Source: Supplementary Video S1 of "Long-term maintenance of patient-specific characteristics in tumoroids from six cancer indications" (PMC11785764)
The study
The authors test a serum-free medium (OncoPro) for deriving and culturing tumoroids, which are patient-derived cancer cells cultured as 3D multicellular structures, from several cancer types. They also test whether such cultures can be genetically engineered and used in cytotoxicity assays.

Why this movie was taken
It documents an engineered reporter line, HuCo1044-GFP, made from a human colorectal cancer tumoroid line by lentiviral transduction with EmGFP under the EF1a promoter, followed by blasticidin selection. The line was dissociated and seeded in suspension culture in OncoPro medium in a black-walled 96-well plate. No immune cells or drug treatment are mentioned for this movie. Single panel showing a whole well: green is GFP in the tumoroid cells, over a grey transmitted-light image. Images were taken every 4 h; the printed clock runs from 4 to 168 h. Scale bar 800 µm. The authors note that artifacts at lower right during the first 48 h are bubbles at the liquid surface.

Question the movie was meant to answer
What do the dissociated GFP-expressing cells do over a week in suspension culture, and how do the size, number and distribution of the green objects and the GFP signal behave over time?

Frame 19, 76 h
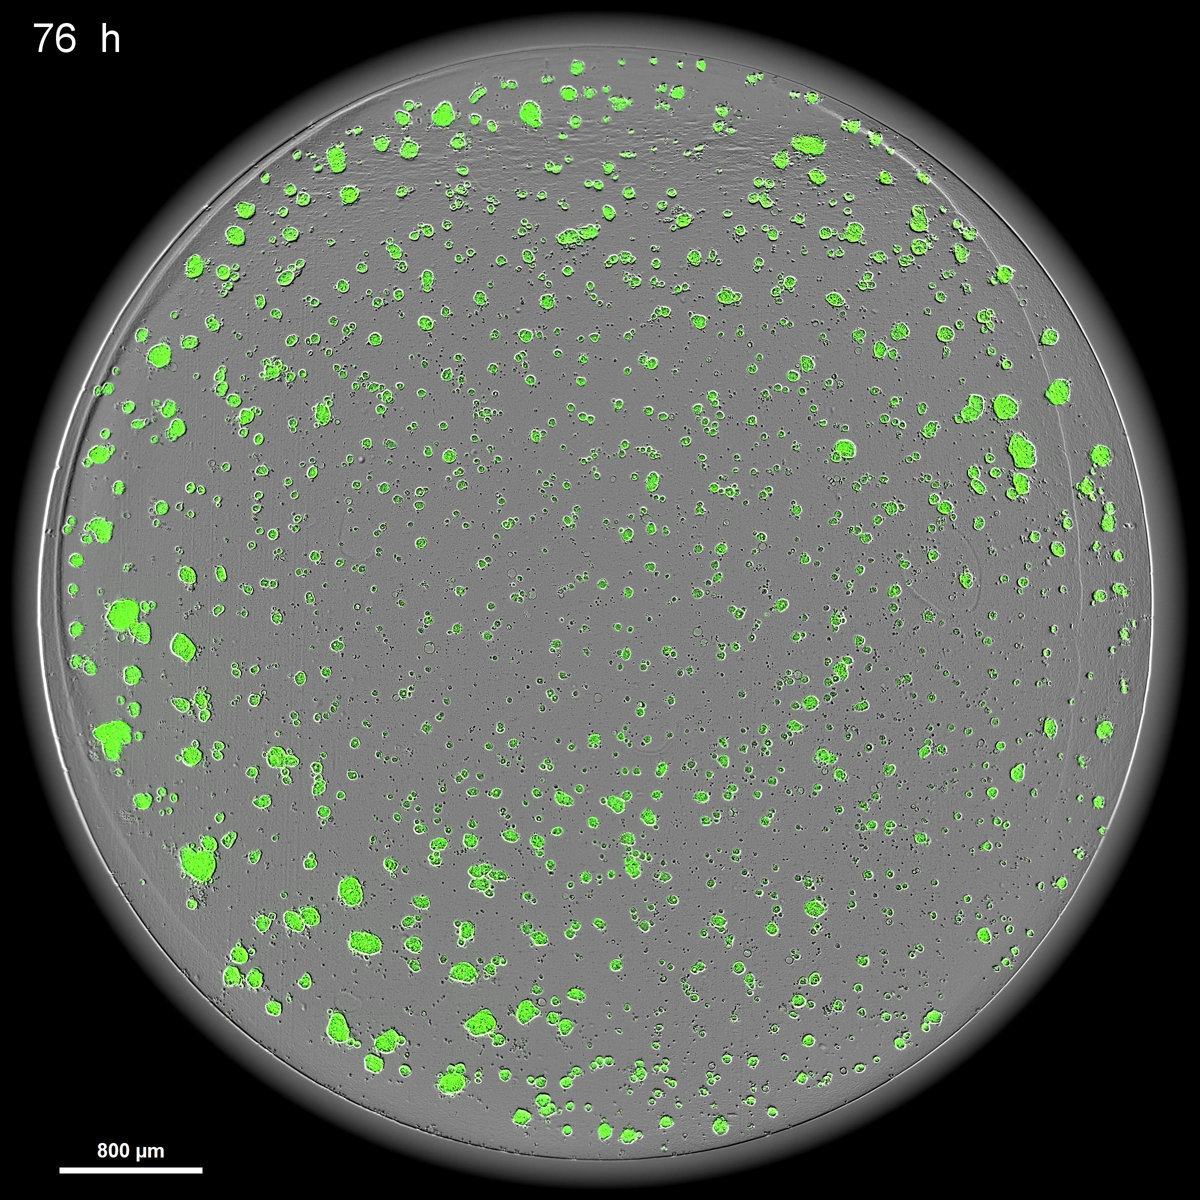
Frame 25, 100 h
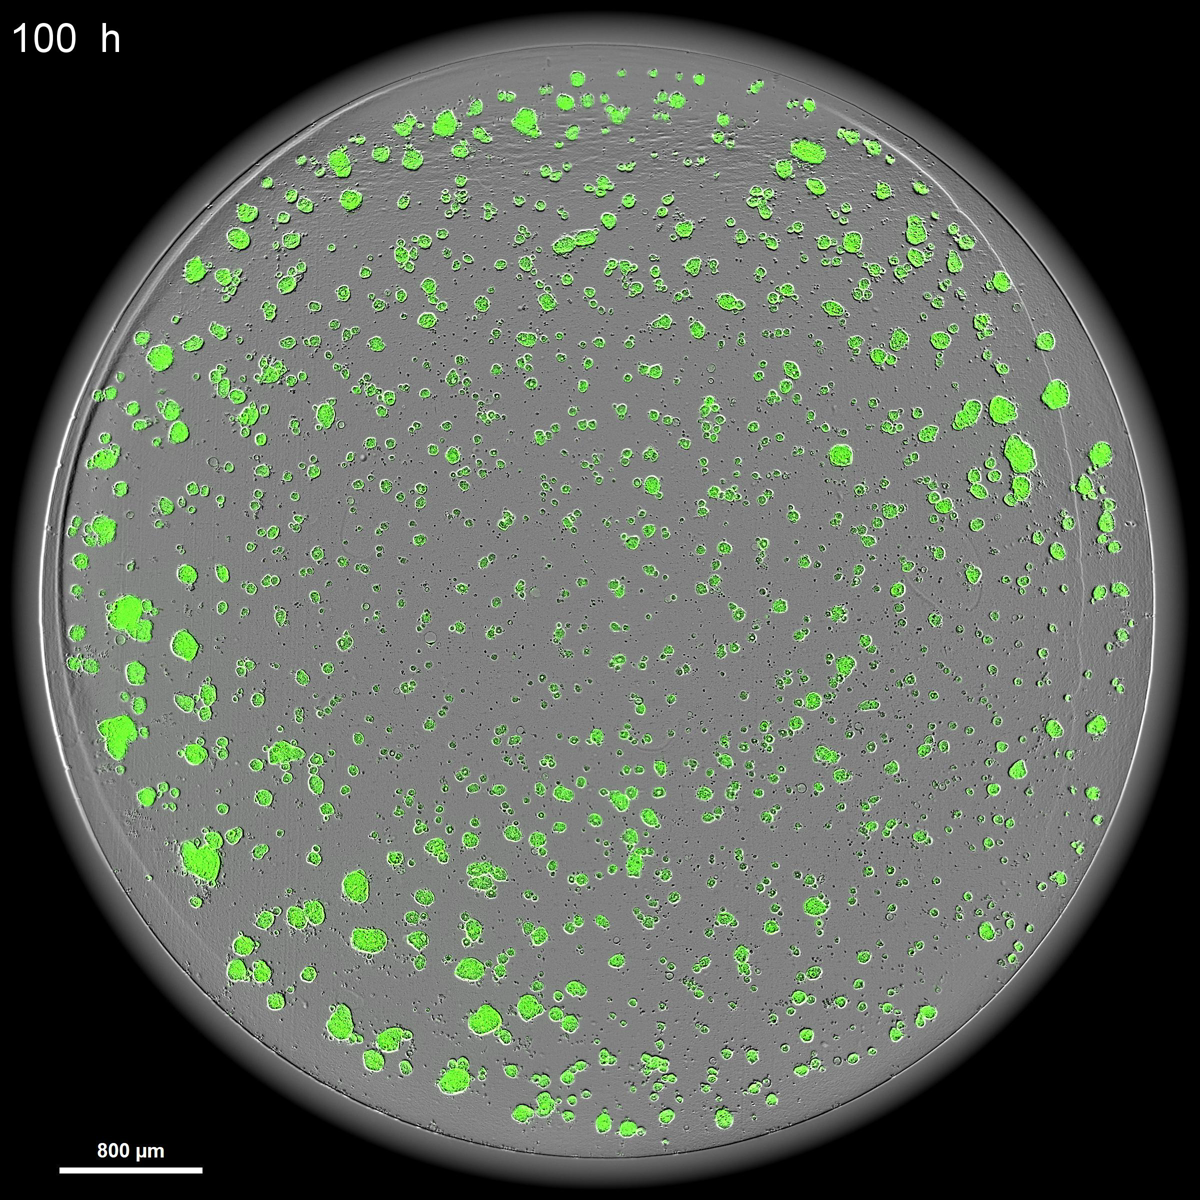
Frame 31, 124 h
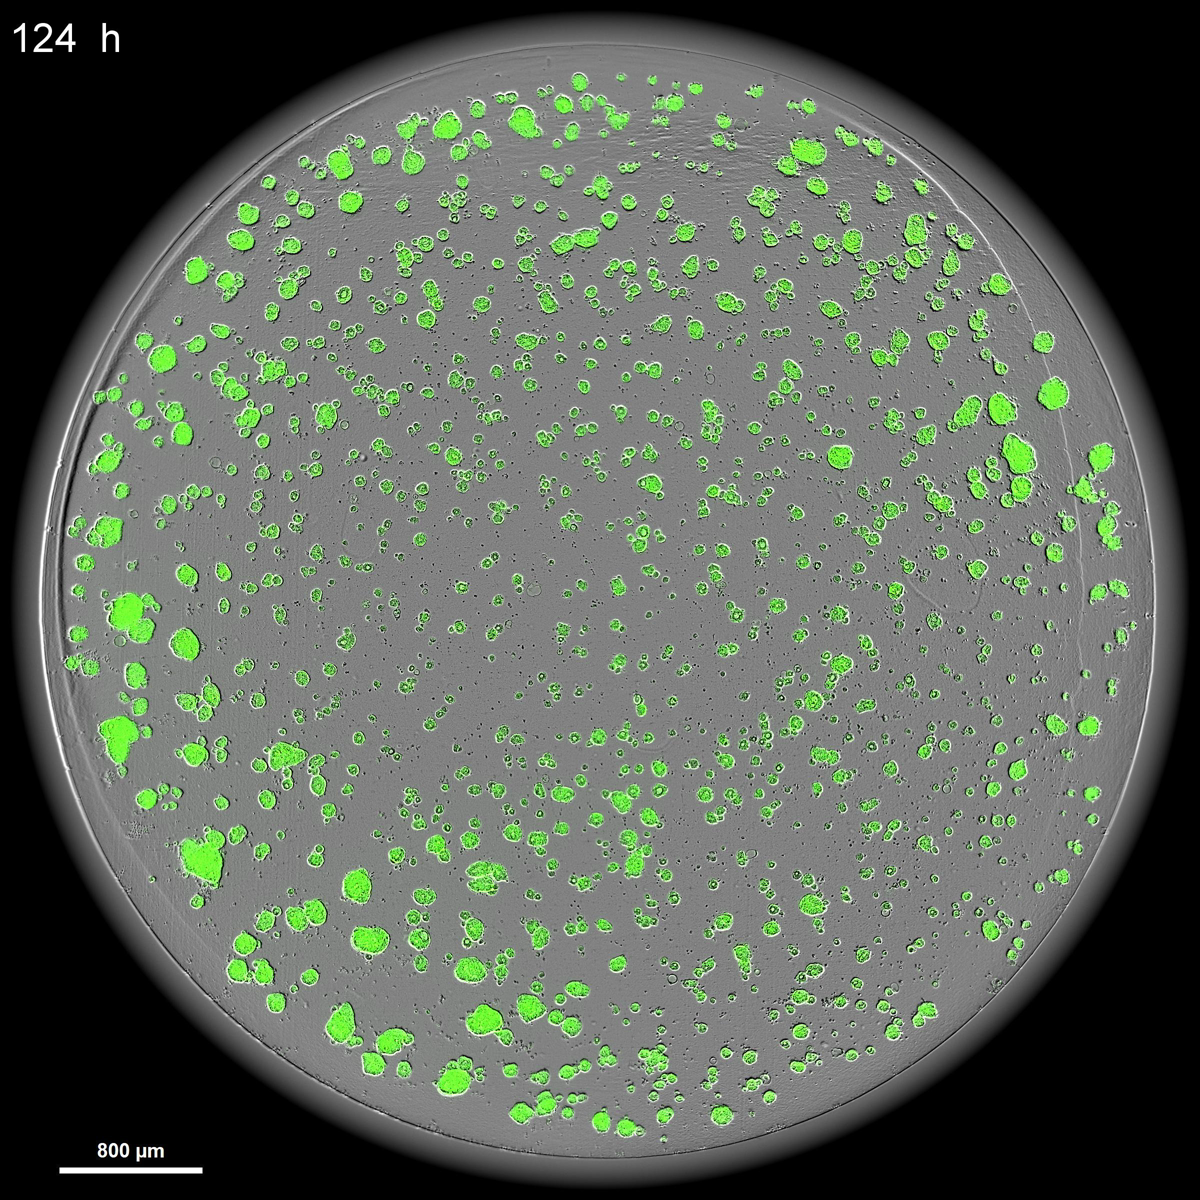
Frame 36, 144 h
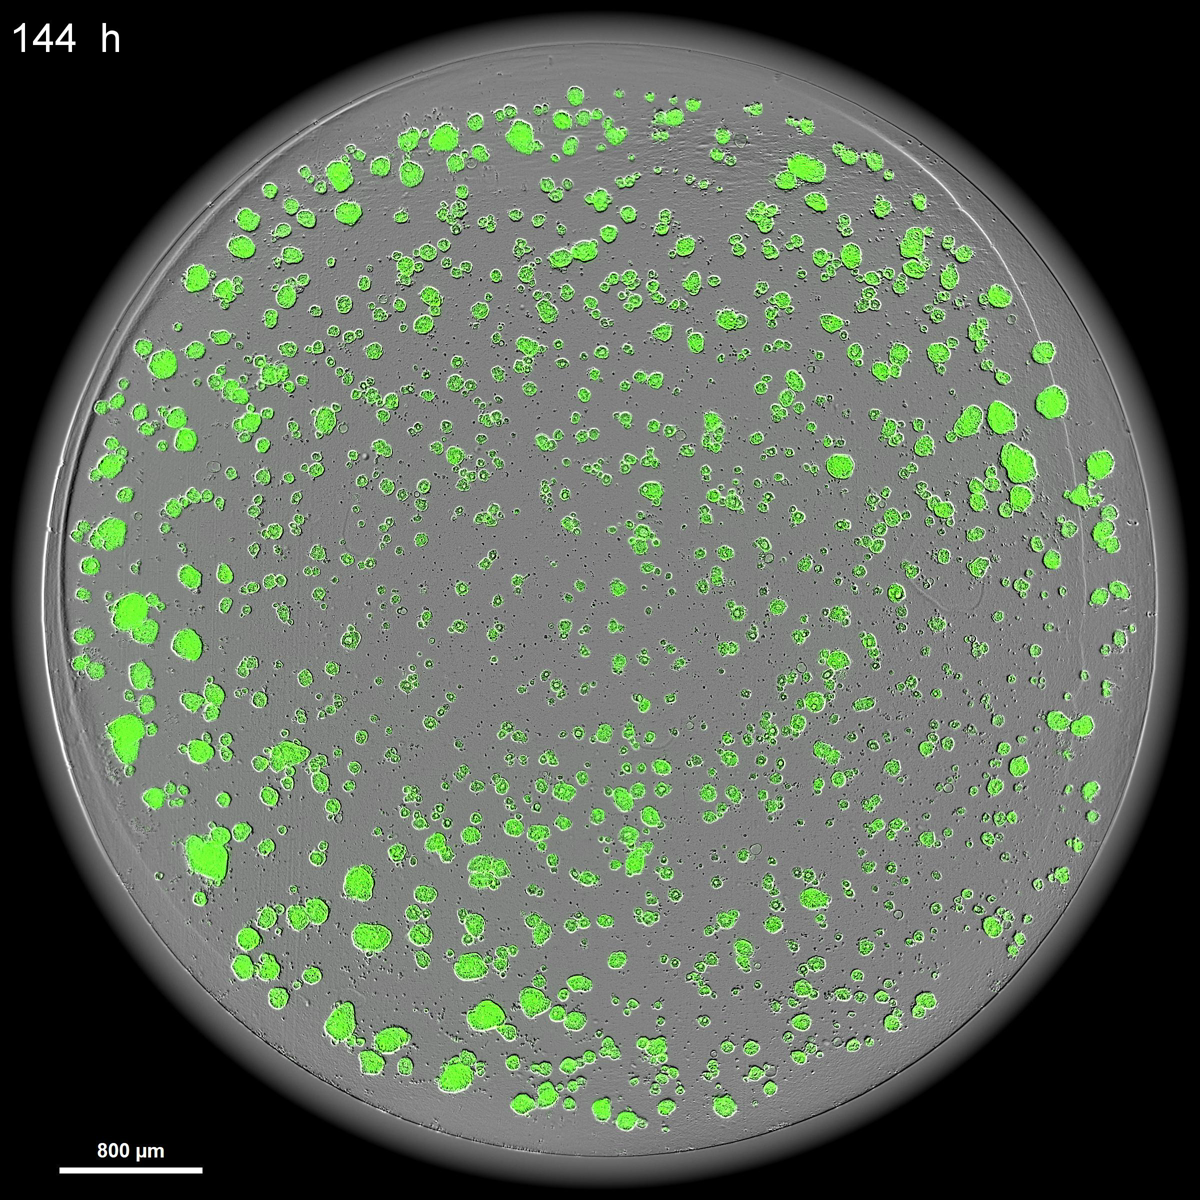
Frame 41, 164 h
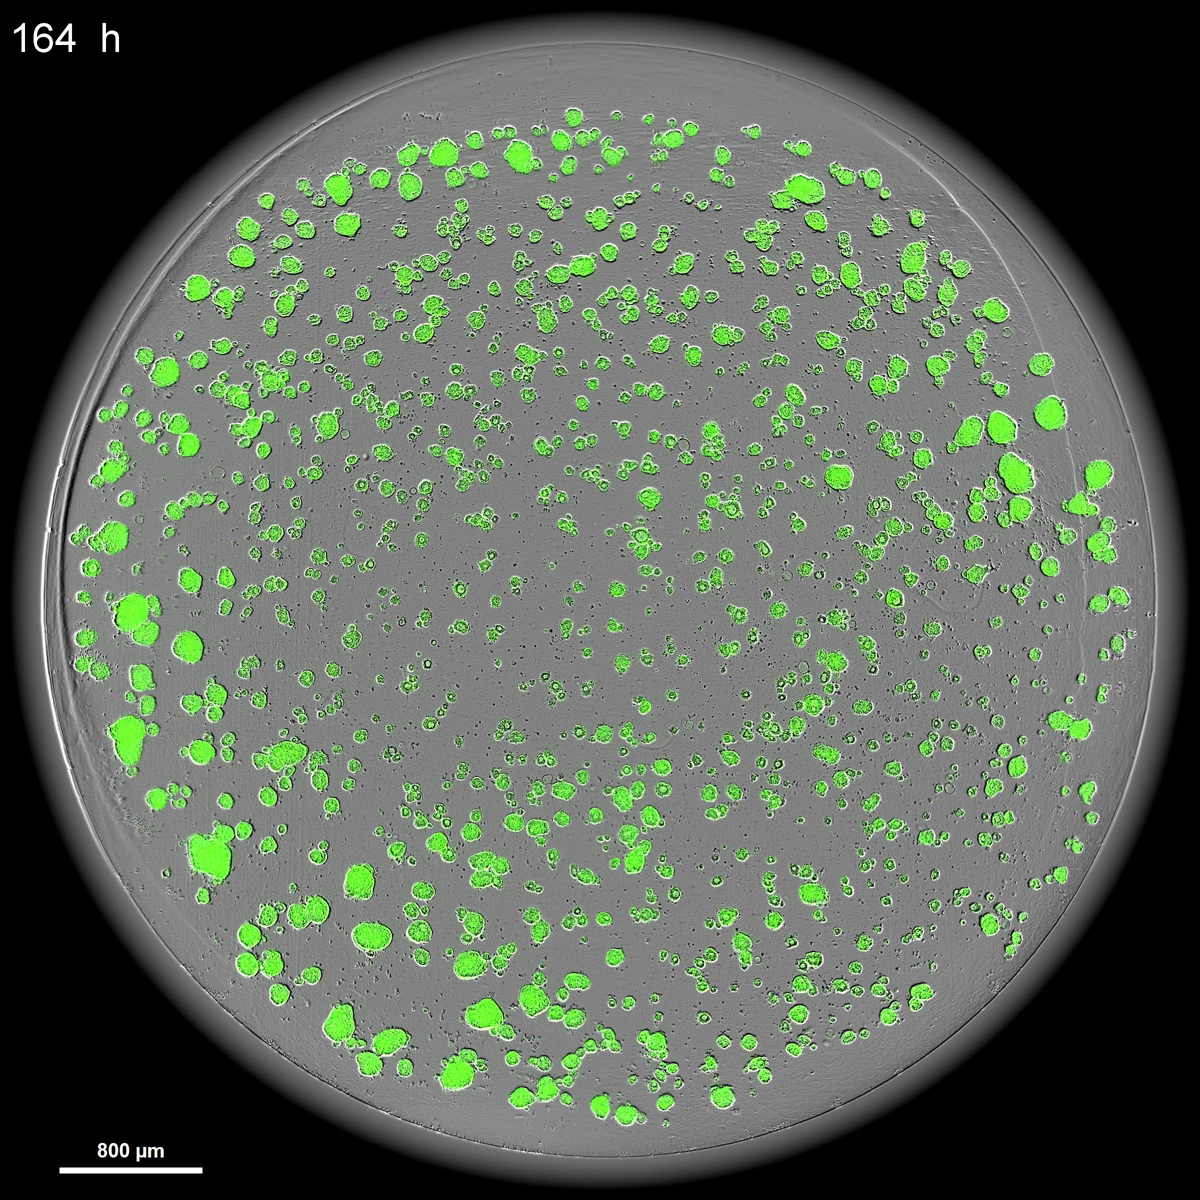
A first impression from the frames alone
Tumoroids lose much of their ability to fuse although contacts become more frequent. Early clumps merged within 4 to 12 h, whereas from about 60 h many touching neighbours keep a visible boundary for days, even after being pushed closer. Lack of encounters cannot explain this. In other epithelial aggregates, mature junctions and jammed tissue resist rearrangement, and a polarised outer surface or basement membrane can block mixing. Which of these acts here is inference.

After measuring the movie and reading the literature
Compact tumour clusters touch but rarely merge
In one well of colon cancer cells, 22 of 39 irregular loose clumps rounded up within a day when followed from 8-16 hours after seeding, but only 29 of 208 irregular or touching clusters did so when followed from 40 hours or later, so most touching clusters kept separate outlines; the loss happens earlier than the first reader thought and has close published precedents.

The tests that would prove lost fusion (two-colour mixing, depth imaging, matrix removal, replicate wells) cannot be run on this movie. It gives outlines, in one well and one plane.

After seeding, single cells gather into loose, ragged clumps that can still merge: two touching at 8 h are one smooth oval by 24-28 h. Of irregular objects followed from 8-16 h, 22 of 39 were rounded a day later. From 24-32 h it was 8 of 28, and from 40-144 h 29 of 208 (p<0.0001 against the first group). Within the late period nothing more is lost: 5 of 36 at 40-56 h against 16 of 105 at 96-144 h. Objects with two or more lobes give the same picture, 13 of 26 falling to 24 of 180. Meanwhile contacts multiply, from 8% of larger objects at 40 h to 40% at 168 h.

So the first reader was right that boundaries persist while contacts increase, but the change is a graded fall over roughly 8-40 h, as clumps become smooth and compact, not a decline beginning at 60 h. Nor is fusion abolished. Two compact tumoroids touching from about 30 h became one oval after more than 100 h, two lobes of another cluster fused at about 48-96 h, and necks widen slowly at every age tested from 24 h.

Several results weaken the case. Early objects shrink as they round, so part of early 'fusion' is tightening of rafts; without shrinking objects only 12 early ones remain, and the difference depends on the cut-off (p 0.003 to 0.19). Many objects could not be followed, 20 of 67 kept at 8 h and 18 of 59 at 120 h. Touching pairs drift apart or together about as much as near neighbours, so adhesion is unproven.

The description I favour is that compaction slows fusion. Why is untested. A basement-membrane coat is a candidate because the group's suspension protocol adds 2% Geltrex, not stated for this movie; polarity and jamming are equally open.

Fig. 8, Supplementary Fig. S14 and the legend use this line to show GFP growth and killing; Figs 1 and 4 show stills of other lines; none addresses fusion. The phenomenon is known: ovarian cancer spheroids stop coalescing as they mature and gain a matrix coat (PMC8358442), Matrigel suppresses airway organoid fusion (PMC8097322), and gut organoid fusion fades after two days (PMC6514079). What is left is the time course in one colorectal well. Mixing two colours at 8, 24 and 72 h, with and without Geltrex, would test it.

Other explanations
1) Different events, not a lost ability (about 50% as a substantial contributor; overlaps with the main reading): early rounding is tightening of loose single-cell rafts. For: early area ratio 0.74-0.87, later 1.06-1.31; weak result without shrinking objects. Against: two discrete clumps did merge; the two-lobed subset still falls, 13/26 to 24/180, p=0.0001.
2) Apparent contact only, overlap at different heights (about 25% as a major contributor). For: single plane; touching pairs are no more bound than neighbours. Against: flattened shared edges and some eventual fusion.
3) Larger bodies relax more slowly (about 15%). For: growth. Against: a fall is present in objects <350 px (21/32 at 8+16 h v 4/21 at 24+40 h, a check, selected rows), and 40-56 h equals 96-144 h (5/36 v 16/105).
4) Survivor and tracking bias (about 25%): fast fusers leave the late pool; only 20/67 (8 h) and 18/59 (120 h) candidates could be followed. Cannot readily explain the fall by 40 h, when contacts are few.
5) Segmentation or display effect (about 5%): thresholded green and edge halos; but cases are visible by eye.
6) ROCK inhibitor blocks organoid fusion elsewhere and is in the group's co-culture protocol; not stated here, and would not explain early merging if present from seeding (about 10%).

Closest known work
NEAREST: PMC8358442 (opened at passages): ovarian cancer spheroids in suspension; early ones coalesce within 24 h, mature smooth ones do not; the mature ones carry a basement-membrane-like coat, and collagenase IV partly restores cell entry and occasionally coalescence. Same: fusion lost on becoming smooth and compact. Differs: ovarian, two-colour mixing, mechanism tested. Left as new here: only the time course in one colorectal tumoroid line (fall over about 8-40 h, plateau afterwards), without mechanism.
PMC8097322 (opened): airway organoid fusion <20% with 20% Matrigel in suspension, over 60% rising to over 90% floating. Same: matrix hinders fusion. Differs: normal mouse airway, far more Matrigel, no age series.
PMC6514079 (opened): chicken gut organoids; fusion frequent in the first two days, later occasional; Y-27632 prevents it. Differs: species, embedded.
PMC10483614 (opened): cancer clusters in Matrigel coalesce through migration or growth; no loss with age described in the passages read.
PMC8438070 (opened): colorectal tumoroids in 3-5% Matrigel suspension; aggregation mentioned, no fusion kinetics in the passages read.
PMC7387529 (opened): spheroid fusion departs from the liquid-drop model.
PMC13579038 (not opened; search listing): stage-dependent fusion of cartilage spheroids.

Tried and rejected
My earlier claim of a single early step complete by 24 h is withdrawn: a check shows a graded fall to about 40 h, and 24-32 h is intermediate. Fixed-window pair following flickered with watershed noise and was not used; it showed no clear age trend (neck ratio about 0.55-0.6 at most ages). First propagation script returned nothing; rerun smaller, which gave 0-7% convex pairs at every age from 24 h but is biased against full merger. Solidity trace of the named right-rim pair jumped between components (359, 864, 508 px), so that case was read by eye. Co-movement test for adhesion gave no clear difference. Continuing decline from 60 to 168 h was sought and not found. Drift (up to 6 px per step) was corrected in tracking; no repeated frames. Cannot be run here: two-colour mixing, depth imaging, staining, matrix removal, replicate wells.

